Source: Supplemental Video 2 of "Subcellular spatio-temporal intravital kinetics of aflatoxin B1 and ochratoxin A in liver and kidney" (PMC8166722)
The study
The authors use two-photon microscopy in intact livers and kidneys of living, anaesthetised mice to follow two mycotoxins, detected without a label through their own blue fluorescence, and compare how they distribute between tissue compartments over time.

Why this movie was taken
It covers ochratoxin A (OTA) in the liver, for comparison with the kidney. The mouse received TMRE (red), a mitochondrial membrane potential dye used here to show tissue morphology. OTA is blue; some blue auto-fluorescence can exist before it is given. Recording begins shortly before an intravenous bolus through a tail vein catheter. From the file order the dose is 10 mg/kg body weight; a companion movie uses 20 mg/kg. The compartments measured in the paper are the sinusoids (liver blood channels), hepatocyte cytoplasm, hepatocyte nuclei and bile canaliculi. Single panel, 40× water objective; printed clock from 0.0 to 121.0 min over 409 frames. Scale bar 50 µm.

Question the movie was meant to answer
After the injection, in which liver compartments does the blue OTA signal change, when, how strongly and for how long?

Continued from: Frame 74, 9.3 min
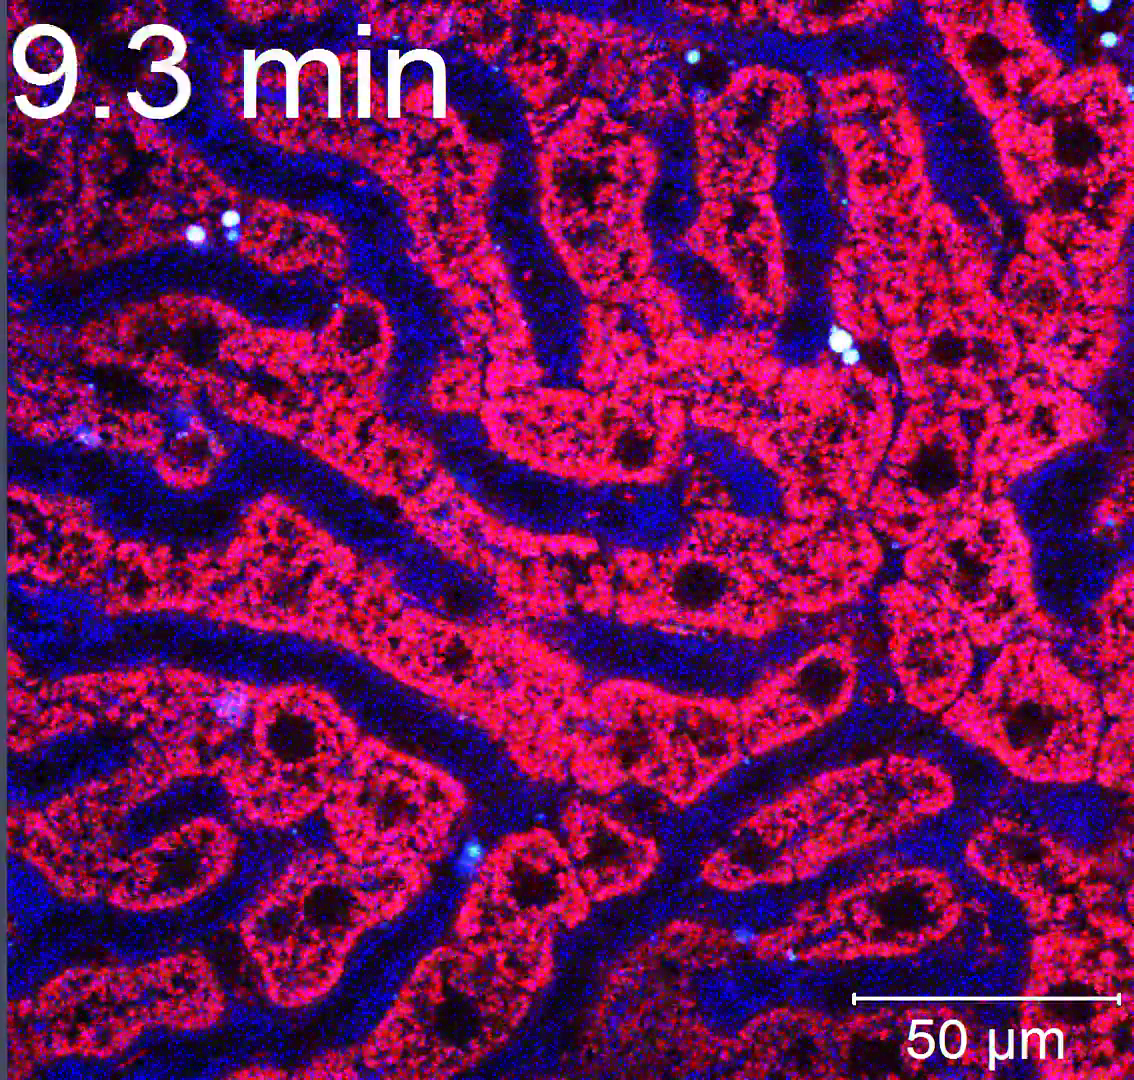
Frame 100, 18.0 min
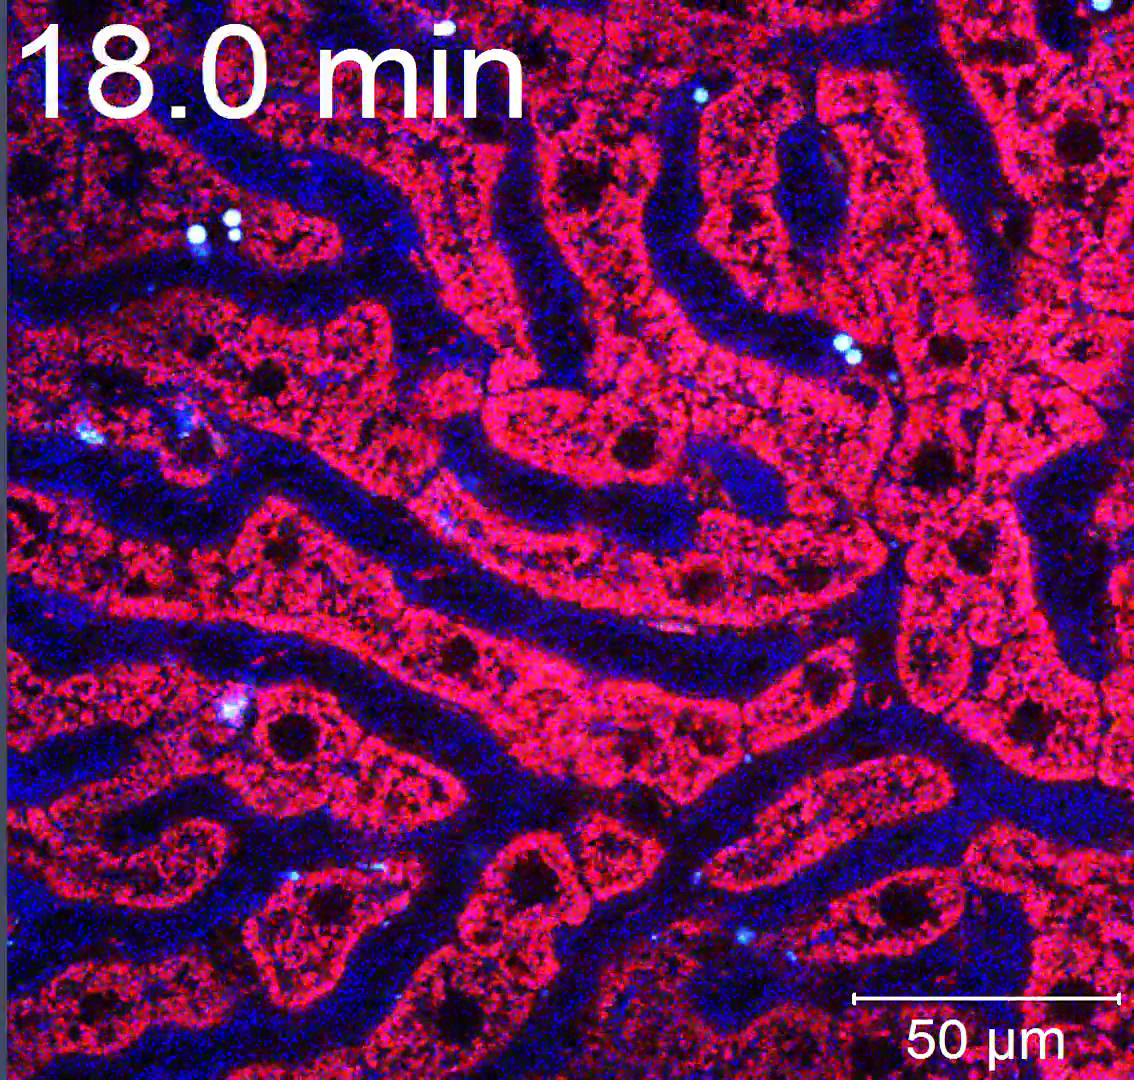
OTA remains in slow exchange between plasma and hepatocytes, with the sinusoids still its main visible compartment almost 18 minutes after arrival. Their signal stays near the 9.3 min level, with no decline beyond the frame-to-frame variation. A large, probably albumin-bound plasma reservoir would explain this persistence, although return of OTA from tissues could also help sustain it.

Hepatocyte cytoplasm keeps its weak OTA-channel signal without a clear rise, so any influx may be nearly balanced by efflux or metabolism. Nuclei remain dark, and no canalicular network brightens along the cell borders, so nuclear entry and biliary export are still undetected.

The central sinusoid joins, separates and rejoins while nearby autofluorescent droplets brighten and fade with it, pointing to repeated focal shifts rather than vasomotion. Mitochondria retain TMRE. A round TMRE-bright body about 7 µm across appears beside a sinusoid at 10.7 min and is gone by 12.3; it is possibly a passing leukocyte.

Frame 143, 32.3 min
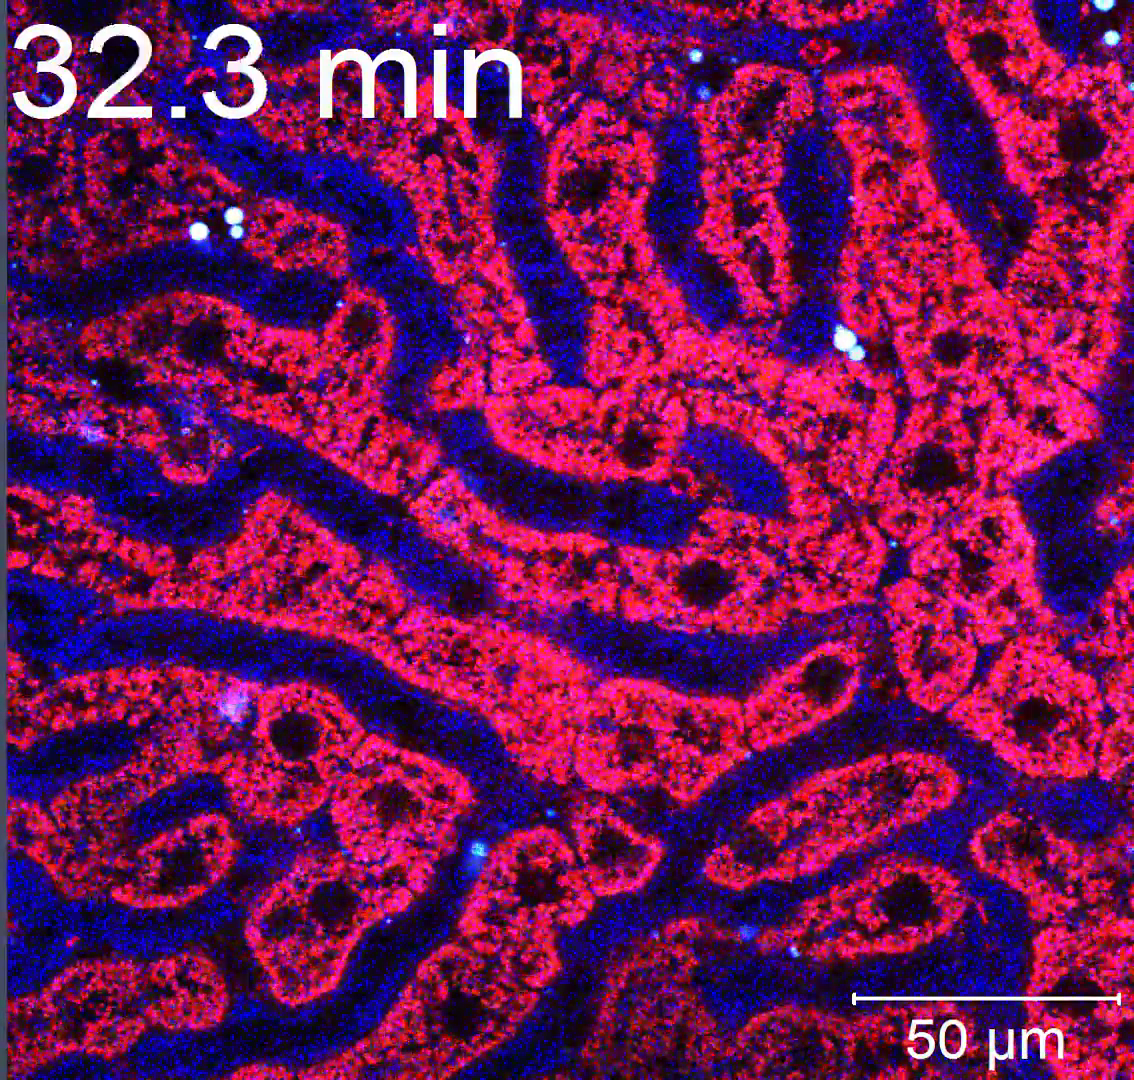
OTA remains in the circulation as the liver passes half an hour after the dose: sinusoidal plasma is still its clearest compartment, with no sustained decline from the 18.0 min level. That fits a large, probably albumin-bound pool being drained slowly, perhaps with some return from tissue.

Flow adds short-lived local differences. One sinusoid fills more evenly with OTA at 27.7 min and another at 30.0 min, and both later regain darker cores. Plasma with few blood cells probably passed through or paused there, so these are not new arrivals of toxin.

Hepatocytes keep only weak OTA-channel signal between their mitochondria. Their nuclei stay dark, and the seams between cells show no bright canalicular network, so nuclear accumulation and biliary export remain undetected. The long central sinusoid splits at 25.0 min, rejoins, and is split again now as neighbouring nuclei change in section, which indicates focal drift rather than constriction. Mitochondria retain TMRE.

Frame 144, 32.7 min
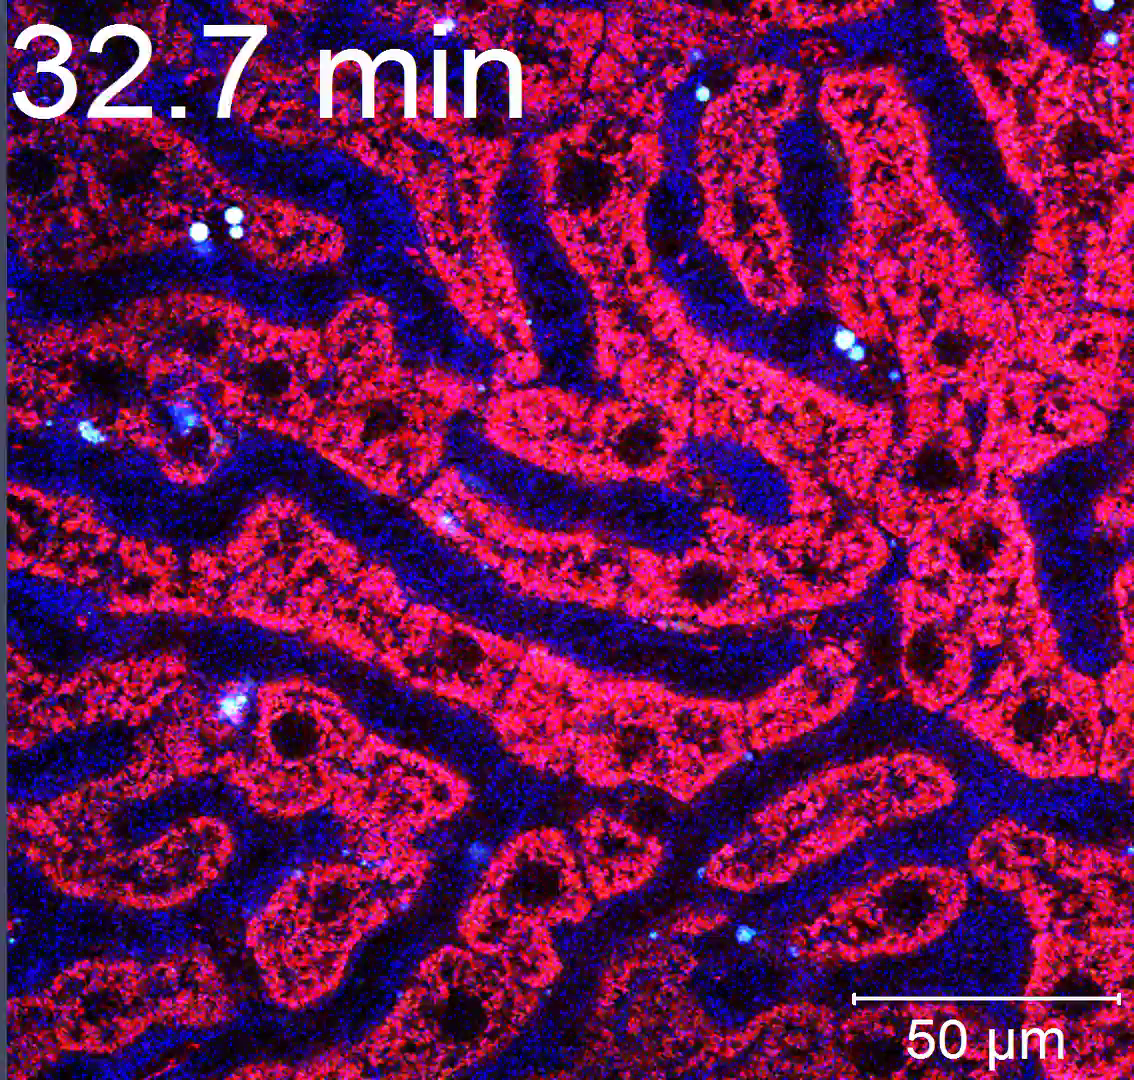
OTA does not visibly redistribute over these 20 seconds. Sinusoidal plasma remains its main visible compartment, at about the same level, so the circulating pool is still turning over too slowly to show a change on this timescale.

The liver's connected sinusoid network becomes clearer as the focal plane shifts. The long central sinusoid rejoins, and two upper sinusoids that looked separate now meet in an OTA-filled channel beside the paired bright droplets. Nuclei and plate outlines change together across the field, so no vessel has opened or dilated. The droplets' place at the sinusoid edge still suits stellate-cell vitamin A stores, and the clusters that brighten elsewhere probably come into focus rather than gain OTA.

A narrow OTA-containing gap between hepatocytes now runs into the sinusoid below it, so it is probably a sinusoidal branch, not a canaliculus. No bright biliary network appears, nuclei stay dark, and mitochondria retain TMRE.

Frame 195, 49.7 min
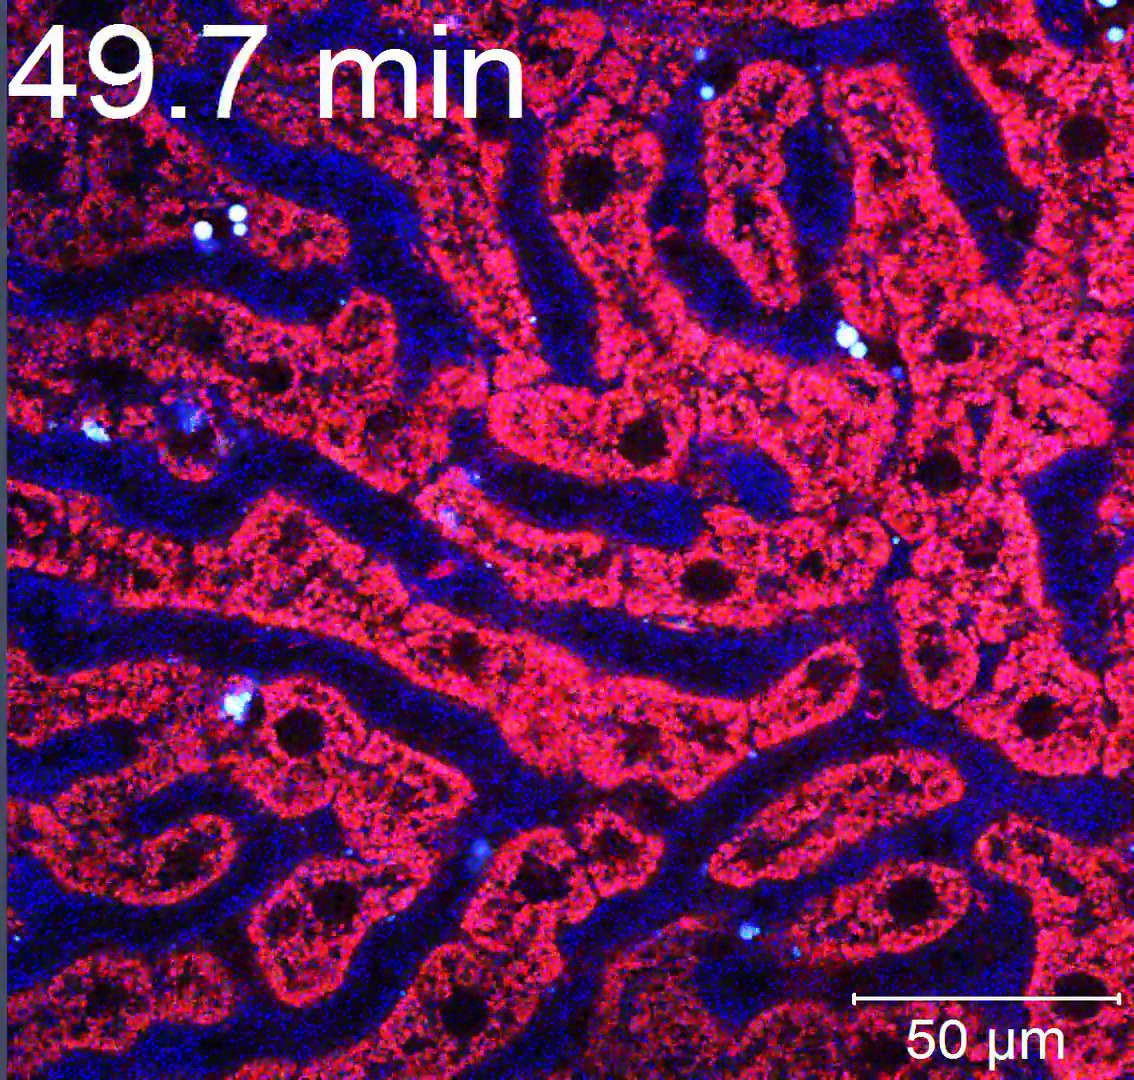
OTA persists in the circulation to almost 50 minutes, with sinusoidal plasma still the compartment that gained most. Its signal averages slightly lower than at half an hour, a drift of less than a tenth that shows only when many frames are averaged. That fits an albumin-bound pool draining slowly, although a small loss of detection could contribute. The weak cytoplasmic gain in hepatocytes is also slowly shrinking rather than building up, so they are not accumulating OTA. Nuclei stay dark and no bright canalicular network appears, so nuclear accumulation and biliary export remain undetected. TMRE retention gives no sign of lasting depolarisation.

Blood-borne cells are the clearest activity. A TMRE-bright cell comes into view in an upper-right sinusoid at about 34.3 min and can be followed in every frame to 41.3. It changes from flattened to rounded to lobed while creeping along the vessel, then leaves. This slow shape-changing movement is typical of a crawling leukocyte, though no marker identifies it. A small TMRE-bright ring lies near the lower end of a right-central sinusoid junction at the end of the interval, and another bright body is caught in a left-central sinusoid at 49.7 min. A dark round profile at the edge of the upper-right sinusoid stays put, so it may be a lining cell's nucleus excluding OTA.

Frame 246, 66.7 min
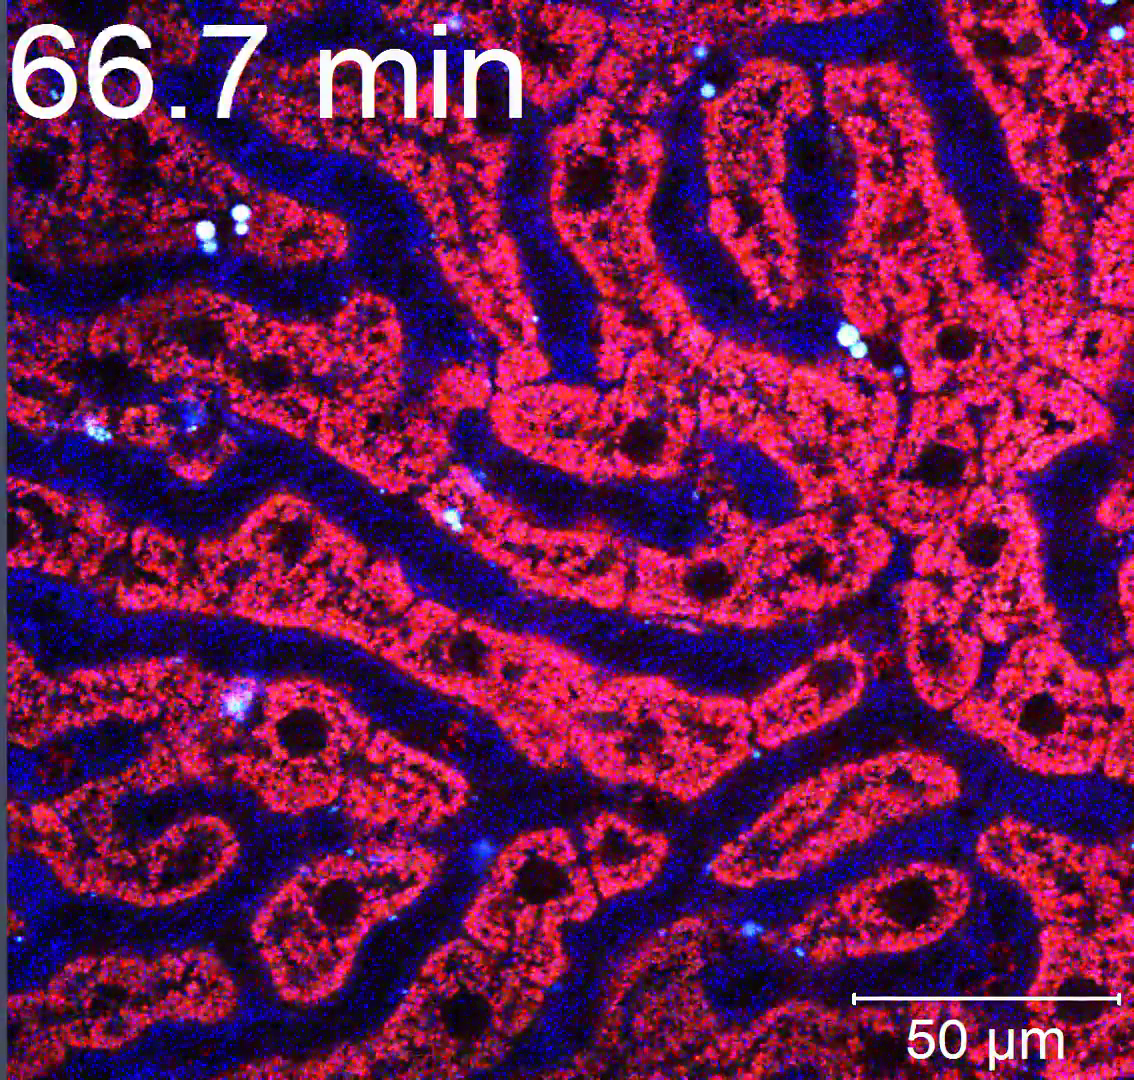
OTA declines only very slowly in plasma past the first hour. Sinusoids remain the compartment with the largest gain at 66.7 min, but across many frames their gain over baseline is about 15% below that at 9 min. The hepatocytes' own gain has fallen to roughly half of its early peak. Plasma and hepatocytes falling together suggests slow net loss from both, as if a probably albumin-bound pool set the level in the cells, although slow detection loss or fading autofluorescence could contribute. Nuclei stay dark. Several seams between neighbouring cells look sharper but hold no bright signal, so biliary export remains undetected; low concentrations or metabolites that fluoresce less could escape notice.

A separate emission, in a detection channel the movie does not name, has roughly doubled over hepatocyte cytoplasm since baseline but scarcely changed in sinusoids. It could be endogenous fluorescence or TMRE spill, and it does not report OTA.

Blood cells keep passing. The left-central body is gone by 50.0 min, so it was carried by flow. At the right-central junction a TMRE-bright cell creeps about 14 µm along the wall from 57.0 to 61.0 min and leaves, and a second enters at 63.7 and follows the same route. Speeds of a few µm per minute fit crawling leukocytes rather than free flow. Brief streaks cross other channels at 55.3 and 63.7. Hepatocyte mitochondria retain TMRE, giving no sign of widespread depolarisation.

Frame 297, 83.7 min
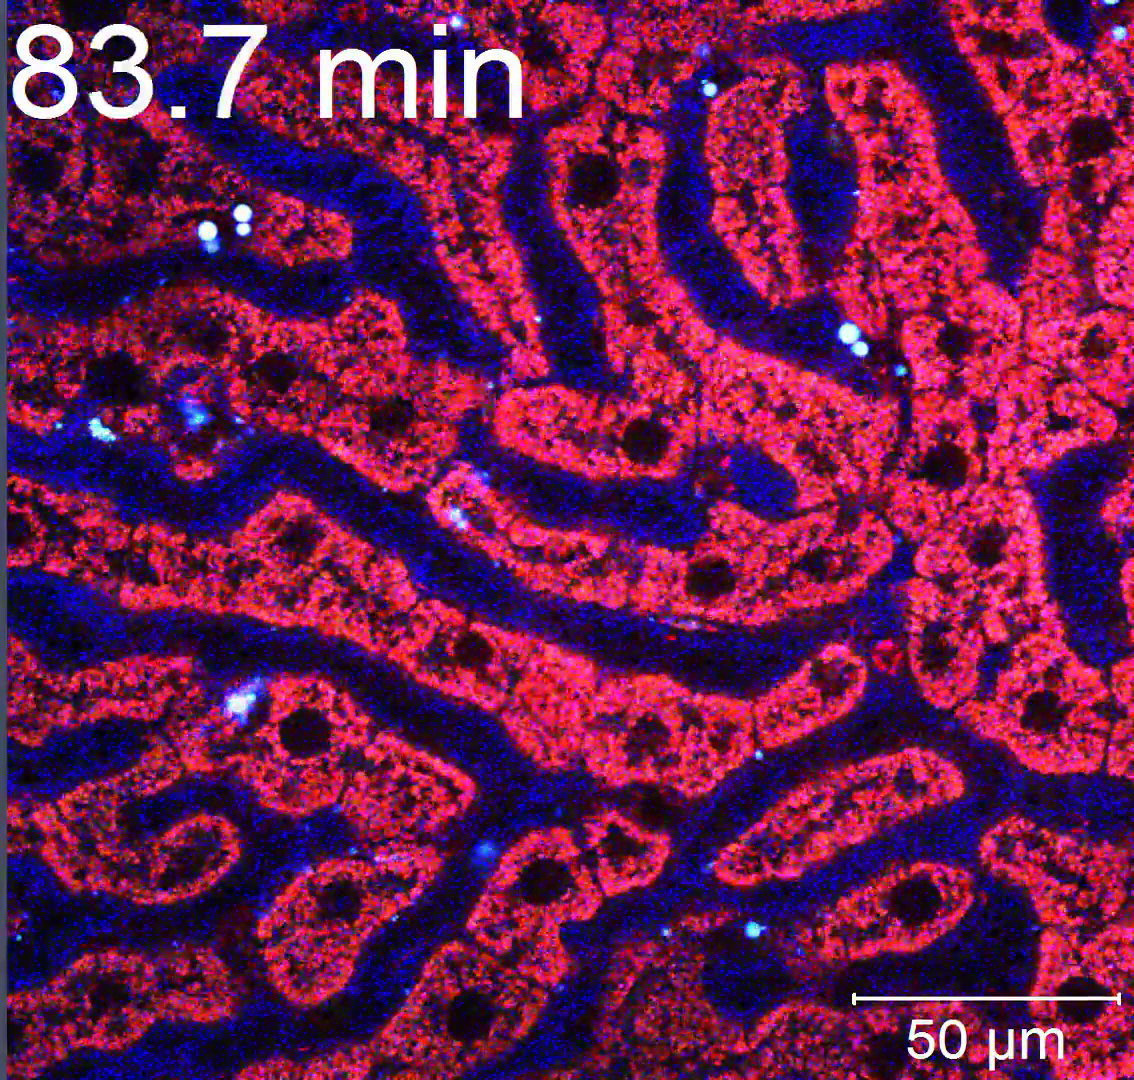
OTA falls only slightly further by almost 84 minutes and is levelling off: sinusoids remain the compartment with the largest gain, at about four fifths of their 9 min gain. Net clearance is therefore slow, consistent with albumin retaining most of the toxin. Hepatocyte cytoplasm gains no OTA signal and has lost about two thirds of its early rise. Nuclei stay dark, including one that comes into section in a left-central plate, and the sharp seams between cells show no bright canalicular network. Biliary export may still occur below detection.

Blood cells continue to pass: a TMRE-bright body about 5 µm long lies in an upper-left sinusoid at 75.0 min only, and another stays in an upper-right one from 77.3 to 78.0 and is gone at 78.3. Two granular patches noted at 66.7 min have also left, which favours mobile cells. At the right-central junction the second crawling cell completes its path and leaves by about 72.3 min, and the route is clear until a third, rounder cell appears at 76.7. This one settles beside the wall and is still there at 83.7, so the cell now at the junction is not the one seen at 66.7. The repeated use of one route suggests a preferred adhesion site, probably for leukocytes. Hepatocyte mitochondria retain TMRE.

